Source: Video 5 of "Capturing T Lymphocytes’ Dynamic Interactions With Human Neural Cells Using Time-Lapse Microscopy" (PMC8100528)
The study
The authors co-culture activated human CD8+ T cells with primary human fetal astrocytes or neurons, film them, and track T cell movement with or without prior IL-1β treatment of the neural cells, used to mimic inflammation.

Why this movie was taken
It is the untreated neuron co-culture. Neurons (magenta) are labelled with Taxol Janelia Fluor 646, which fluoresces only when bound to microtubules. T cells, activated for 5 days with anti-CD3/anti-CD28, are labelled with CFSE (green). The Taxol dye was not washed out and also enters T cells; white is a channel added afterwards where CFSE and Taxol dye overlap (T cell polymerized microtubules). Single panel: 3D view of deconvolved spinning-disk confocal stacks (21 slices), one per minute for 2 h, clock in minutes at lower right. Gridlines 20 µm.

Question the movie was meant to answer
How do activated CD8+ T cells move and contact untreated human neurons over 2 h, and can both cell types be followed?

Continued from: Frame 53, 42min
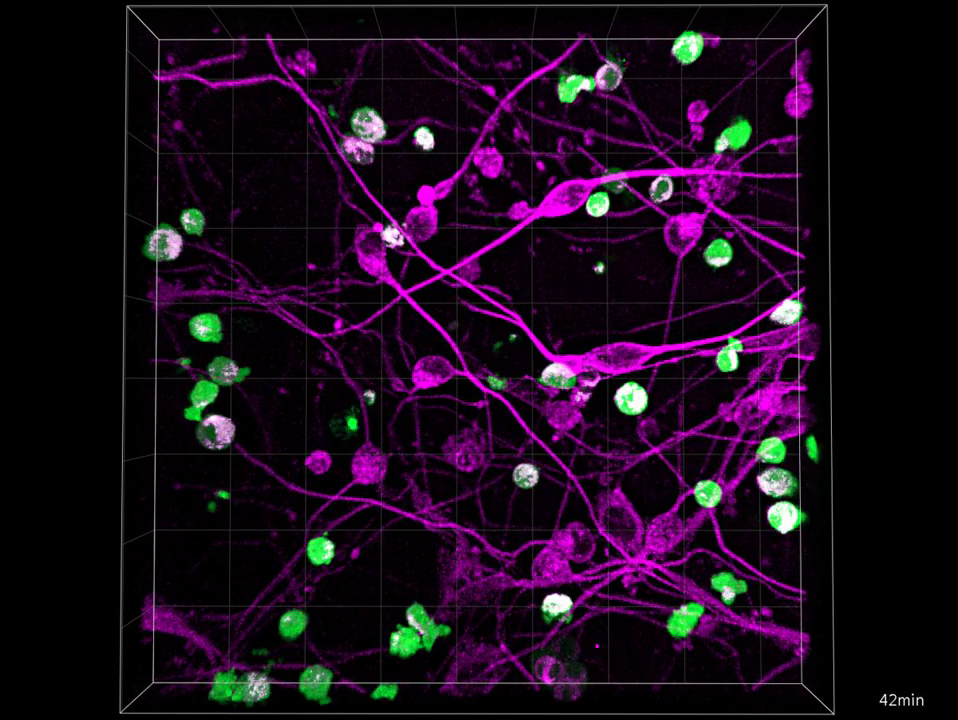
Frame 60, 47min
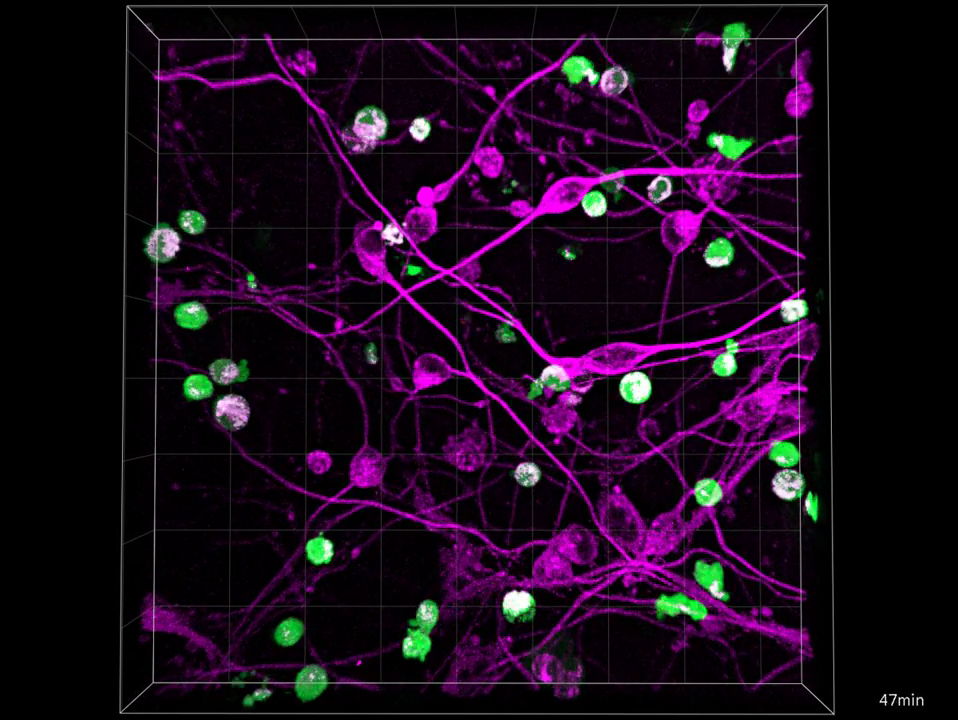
The activated T cells keep searching without settling on neurons, and turnover at the edges now changes which cells are in view. At the right edge, an overlap-rich T cell shifts about 7 µm outward in a minute and crosses the border of the imaged volume, leaving only a slice in view. At the upper edge, one T cell disappears as another arrives and stretches outward, its overlap-rich narrow end trailing.

Over the lower neurite bundle, the two T cells compact and meet at 44 minutes, then separate and elongate again, another brief contact. Nearby, an overlap-rich T cell glides about 10 µm, more than half of it between 44 and 46 minutes, while staying nearly round, so roundness does not always mean arrest.

Under the lower spindle-shaped neuron, the lingering T cell holds an overlap-poor process away from the neuron from 43 to 47 minutes. Its overlap stays on the neuronal side, which fits either a rear anchor or microtubules facing the contact; a synapse remains unproven.

The upper spindle-shaped soma barely advances, so its movement is intermittent.

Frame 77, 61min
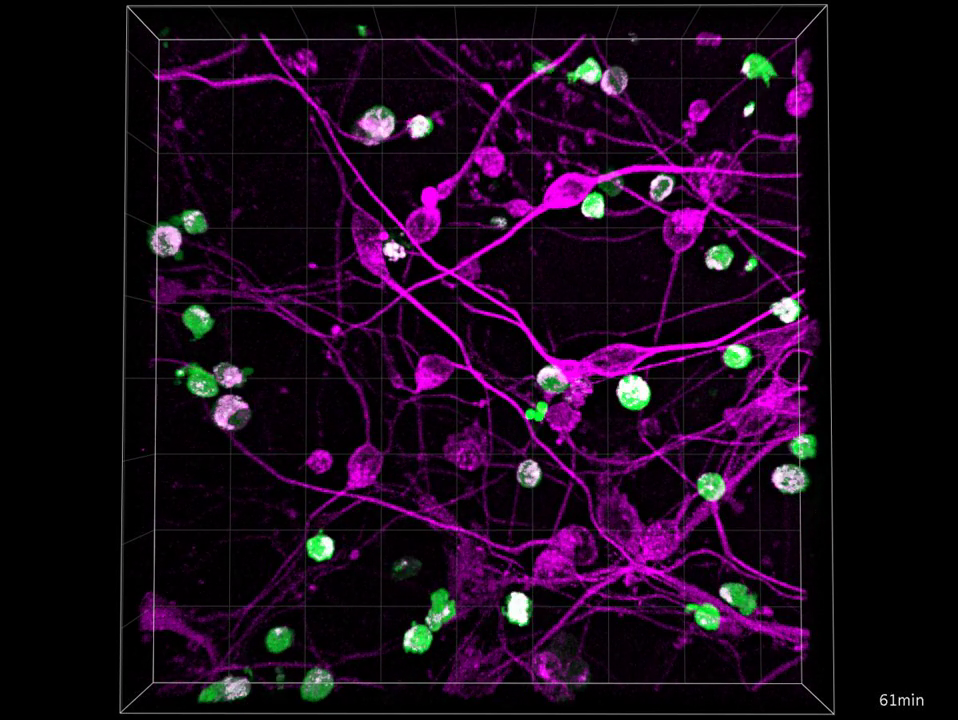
One T cell makes a sustained crawl while most others still search locally. The overlap-poor T cell at the upper right elongates and contracts repeatedly with its overlap at the rear, covering about 20 µm by 56 minutes, then mostly stalls. A small overlap-rich body enters from the right edge, comes close to it at 57 minutes and stops nearby. Near the right edge, another T cell moves about 7 µm inward by 52 minutes, reverses and travels about 12 µm outward, with a faint overlap-rich tail by 58 minutes. That fits re-polarization of the actin front, with microtubules trailing again.

Over the lower neurite bundle, the two T cells meet again at 50 and 57 minutes, part each time and compact by 61, so their contacts recur without lasting.

Under the lower spindle-shaped neuron, the lingering T cell withdraws its process by 54 minutes and stays rounded. Its apposition has now lasted about an hour, suggesting adhesion or confinement; its overlap no longer points clearly toward the neuron, which weakens the case for a stable synapse.

The upper spindle-shaped soma shifts only about 1 µm, so its movement has nearly stopped. Its trailing process beyond the neurite crossing has lost about 40% of its Taxol signal since the start while neighbouring neurites kept theirs, fitting microtubule loss or withdrawal from that branch.

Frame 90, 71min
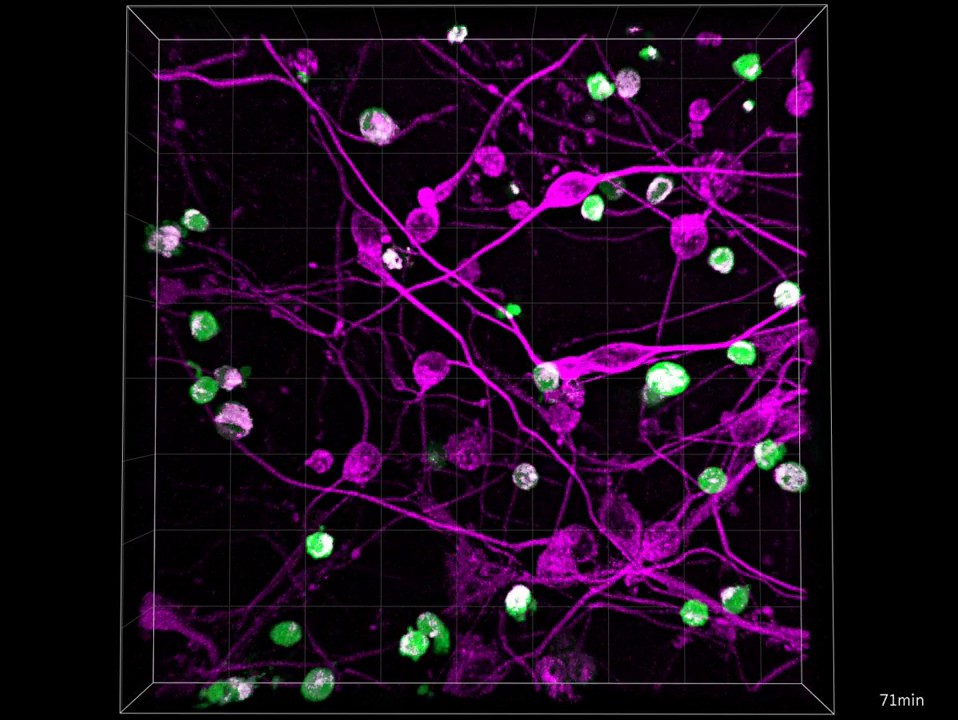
One T cell commits to directional crawling while most others keep shuttling locally. The overlap-rich T cell beside a larger, stationary partner in the upper left leaves it after 62 minutes, covers about 10 µm in two minutes, then slows, reaching the upper edge roughly 25 µm from its start. It stays nearly round, again showing that compact T cells can travel.

At the right edge, another T cell moves about 10 µm inward by 66 minutes, reverses, then returns by 70, probably by repeatedly switching its actin front. Over the lower neurite bundle, the two T cells touch and part again.

Beneath the lower spindle-shaped neuron, a large T cell stays smooth and round until 70 minutes, then shifts about 6 µm and shows a dim lobe. It may be repolarizing, though a second T cell beneath it is possible.

The upper spindle-shaped soma has stalled, while the right-hand one slides about 2 µm down its process. A two-lobed CFSE-positive body travels steadily, then wanders, leaving drift or motility undecided.

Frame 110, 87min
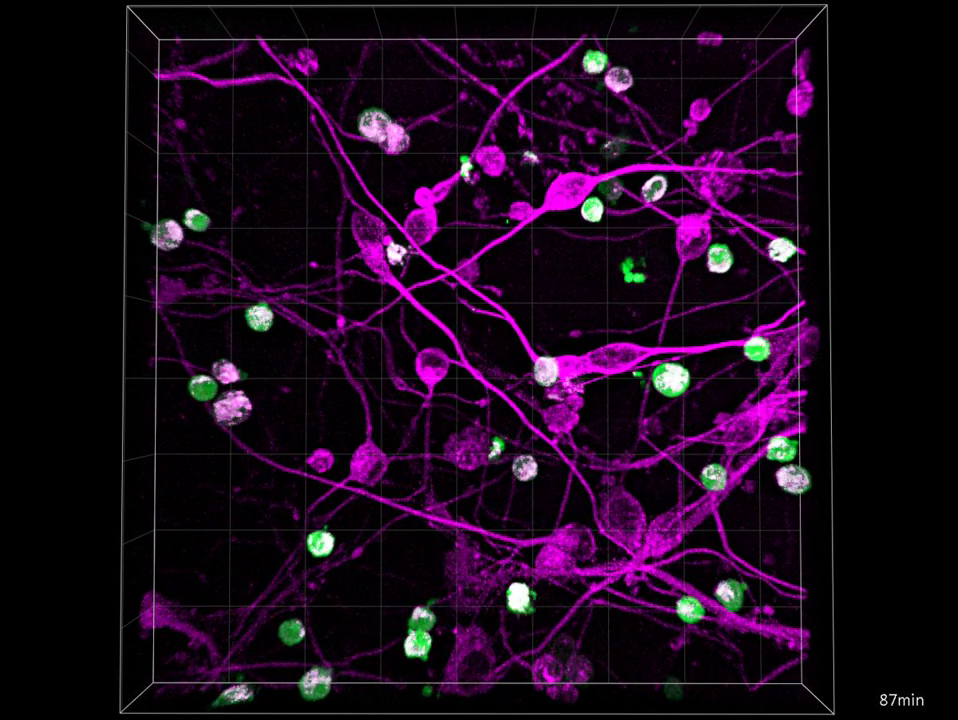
The activated T cells now show two styles of travel: slow gliding and brief lobed crawling. Beside the left neurites, one nearly round T cell covers about 15 µm at roughly 1 µm per minute while nearby cells stay put, so active migration is likelier than flow. At the right edge, an overlap-rich T cell turns lobed, crosses about 12 µm between neurites by 82 minutes, then mostly stays beside the upper one. At the upper right, the long-stalled T cell crawls out of the imaged volume by 78 minutes with overlap at its rear. The small overlap-rich body it leaves behind elongates at 77–79 minutes and travels 15–20 µm, so it may be a small motile cell. Over the lower field, T cells extend protrusions at 74–79 minutes and round up again.

Beneath the lower spindle-shaped neuron, the large T cell is round again by 74 minutes without its dim lobe. That weakens my repolarization reading and favours a second T cell passing at another depth. In the upper left, the large T cell resolves into two with unequal CFSE, fitting overlapping cells better than division.

The two-lobed CFSE-positive body becomes a multi-lobed cluster without visible overlap, now favouring drifting apoptotic fragments over a motile one. The neurite network holds its layout.

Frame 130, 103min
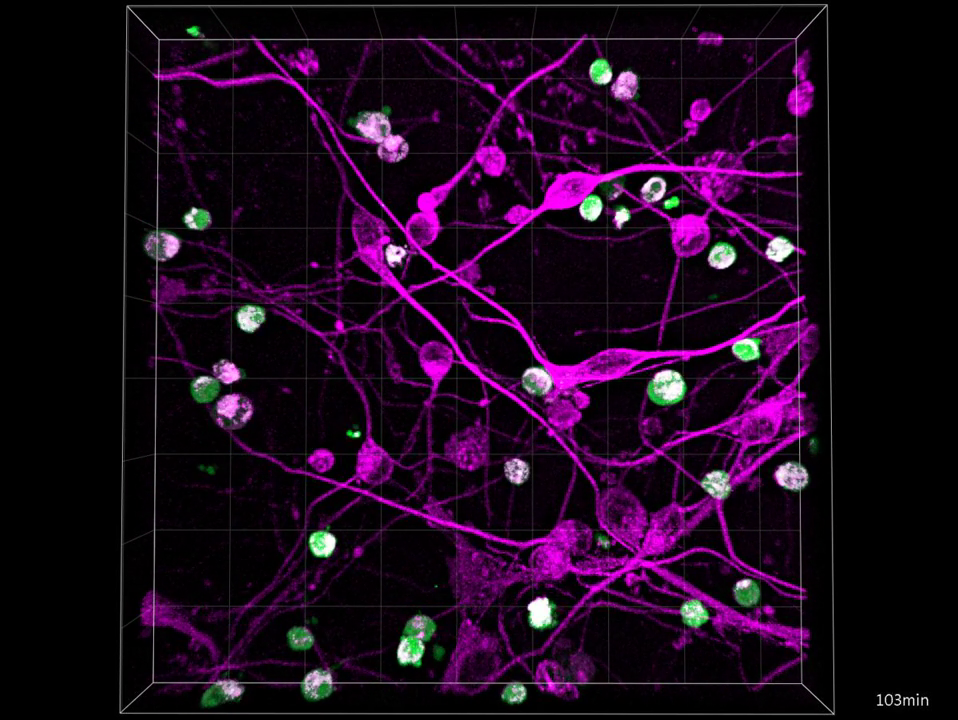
Most activated T cells are in a quieter phase, round and holding position, while a few still crawl in short bursts; their typical step each minute is about half that of the first 20 minutes. The brightly overlap-positive T cell at the lower centre keeps shifting its lobes, then moves about 7 µm after 98 minutes. To its right, another T cell extends a process at 89 minutes, withdraws it and drifts about 5 µm the opposite way, again a probe that did not become the front. The slow glider by the left neurites has stopped. At the right edge, the T cell that had shuttled in and out slips almost wholly out of the imaged volume, while the overlap-rich one beside the upper neurite stays.

The touching T cell pairs at the upper left, upper edge and lower field remain together. Each has been side by side, apart from short gaps, since the start, so adhesion is plausible, although crowding or low motility could also keep them together.

The CFSE-positive cluster divides into pieces and reverses direction. A small overlap-positive body, if tracked correctly, also reverses before crossing the open gap at 6–8 µm per minute. Their steps often share a direction, favouring drift, though the second could be a small motile cell. The neurite network keeps its layout.

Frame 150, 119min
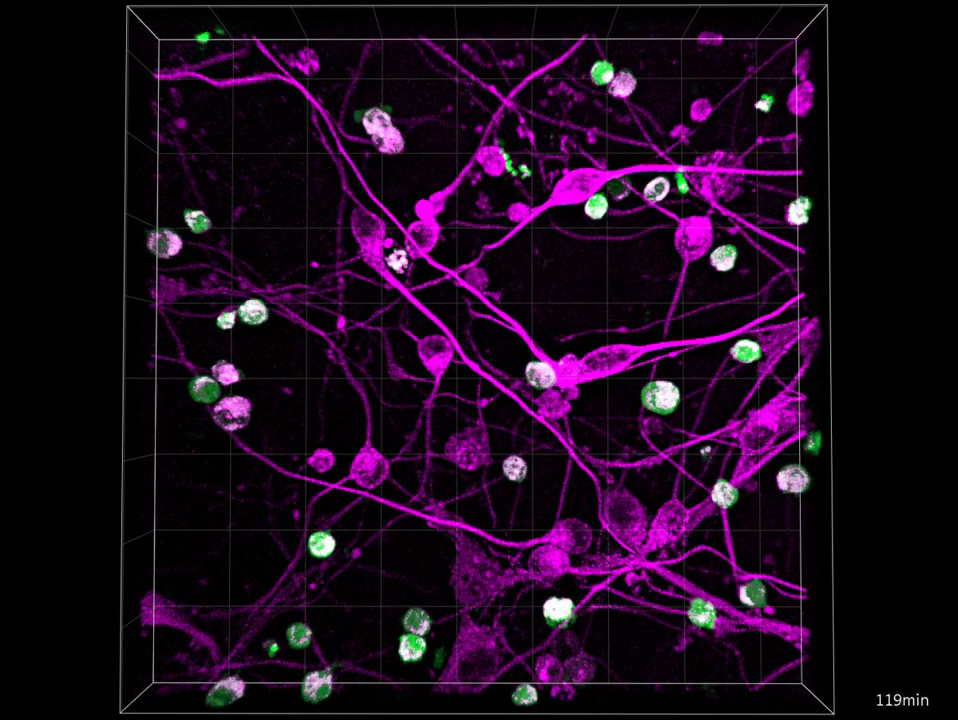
The activated T cells end the two hours mostly rounded, with a few still moving among neurons that have largely kept their layout. At the left, a small overlap-positive cell enters by 105 minutes, skirts the stationary T cells there and ends about 35 µm away by 119, reaching a round T cell beside the neurites. Its sustained pace of about 3 µm per minute favours crawling, though its small size leaves a drifting fragment possible. At the right edge, an overlap-rich T cell stays put until 114 minutes, then moves about 10 µm in four minutes, again a short burst after a pause.

The three touching T cell pairs remain together, and the upper-left pair presses closer, strengthening the case for adhesion. T cells near the spindle-shaped neurons linger too, but no lasting microtubule orientation supports stable synapses.

The upper spindle-shaped neuron's trailing process thins and kinks where it nears the neurite crossing, from about 117 minutes. A process that loses straightness has probably lost tension, through detachment, remodelling or early degeneration; nothing here assigns it to T cells.

Beaded CFSE-positive pieces without visible overlap appear near the upper neurons, probably apoptotic fragments. Apposed neuronal somata show no obvious collapse, so this movie gives no clear sign of killing.

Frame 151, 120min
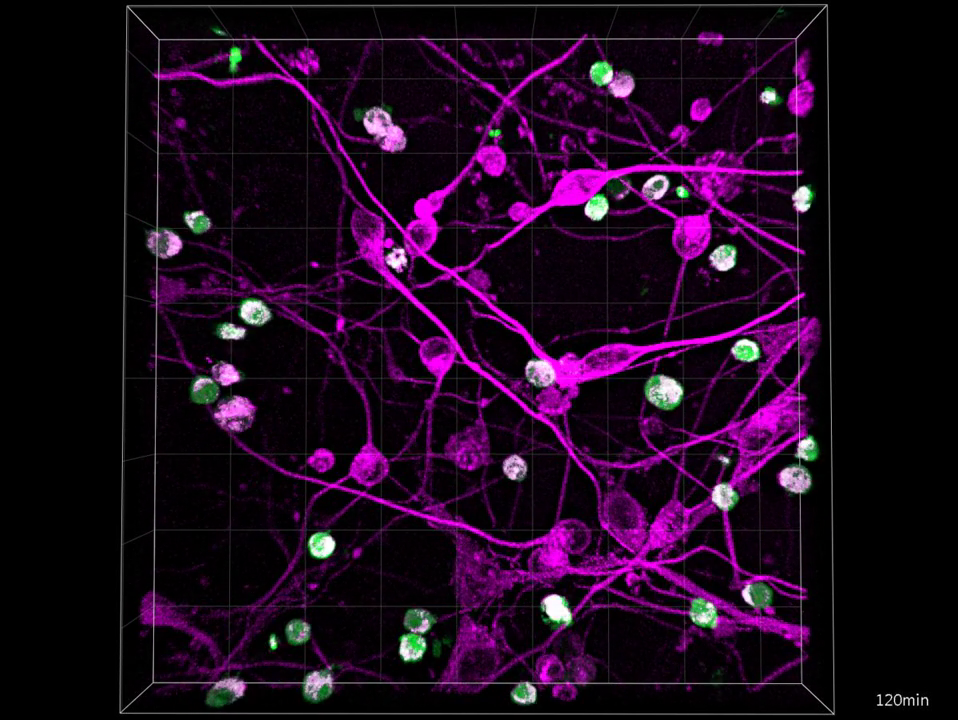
In the last minute most of the activated T cells hold position while a few crawl in short steps, so the quiet phase continues. The small overlap-positive cell at the left does not stay at the round T cell it reached. It elongates and backs off about 3 µm, turning from its previous course, so this contact was brief; the shape change fits crawling better than a drifting fragment. The overlap-rich T cell at the right edge shifts about 4 µm more, while below it another T cell edges inward and its overlap becomes visible, probably as more of it enters the imaged volume.

The three touching T cell pairs stay together. The beaded CFSE-positive pieces beside the upper neurons are gone from their place, leaving two specks several micrometres away, as expected of loose fragments.

T cells apposed to the spindle-shaped neurons remain rounded, and those neurons keep their microtubule-rich somata. The upper one's trailing process is now thin and wavy, however, and beyond the neurite crossing it holds only about half its starting Taxol signal, while neighbouring neurites kept theirs. Over two hours, prolonged apposition brought no visible collapse of a soma; the weakened process could be migration-related withdrawal, and slower injury cannot be excluded.

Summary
Activated CD8+ T cells crawl by extending an actin-driven front and contracting the rear; here they searched locally among neurons whose microtubule-filled neurites offered a largely stable landscape. In the first 50 minutes, many T cells alternated between lobed and round. Most stayed within small territories, with occasional bursts, such as about 20 µm in two minutes by 13 min. Overlap signal often sat at the narrow rear, consistent with a trailing microtubule organizer, but several apparent new fronts proved transient. Between 47 and 87 min, a few cells made longer excursions, some while nearly round. Movement then waned: the median step fell from about 0.9 to 0.4 µm per minute between the first and last 20 minutes, although one small cell still ended about 35 µm from its entry point by 119 min.

T cells met and left neurites and, over the lower neurite bundle, each other; other pairs stayed side by side almost throughout. Some T cells lingered beside neuronal somata for an hour or more. Those somata showed no obvious collapse by 120 min, but one neuron's trailing process faded and finally kinked. Small CFSE-positive pieces were probably apoptotic fragments.

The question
The movie answers this partly. Untreated neurons did not generally arrest T cells: crawlers crossed or passed neurites (37–42 and 71–87 min), alongside local probing and prolonged lingering (27–61 min). Both cell types can be followed, because most neurites trace continuously and CFSE marks most T cells throughout. Identity is less secure for fragments, overlapping T cells and those leaving the volume, and late in the movie when overlap signal dominates many T cells (compare 0 and 120 min). Apposition in one projected view does not prove contact, and neither synapses nor killing were shown. One movie without IL-1β treatment cannot show what inflammation changes.

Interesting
1. T cells become slower and rounder as overlap rises from about 0.3 to 0.5 of their area. Accumulating Taxol dye could contribute: in other work, 10 µM taxol left T cells round and stationary (PMC2808253). However, in the companion untreated-astrocyte movie T cells also slow and round up with little overlap, so overlap is not required; phototoxicity or waning activation may suffice. The trend is clear, its cause uncertain. Test washed-out dye, dye-free T cells and lower light dose.

2. The upper spindle-shaped soma slides about 20 µm by 37 min, then stalls near T cells by about 47 min. Beyond the neurite crossing its trailing process loses about half its Taxol signal while neighbouring neurites keep theirs, and near the crossing it kinks at 117–120 min. This suggests somal translocation with trailing-process withdrawal, though tension or degeneration is possible. I am confident of the movement and the fading, not of the mechanism or any T cell role. Film neurons without T cells, label centrosomes and inhibit myosin II or dynein.

3. Three T cell pairs (upper left, upper edge, lower field) are side by side at 0 min and still at 120 min, apart from short gaps and despite reshaping, while the pair over the lower neurite bundle meets and parts repeatedly. Selective homotypic adhesion, perhaps through LFA-1 and ICAM-1, is plausible; chance neighbours of low motility could look alike. Confidence is moderate for the persistence, low for the cause. Block LFA-1 and measure pair lifetimes in 3D.

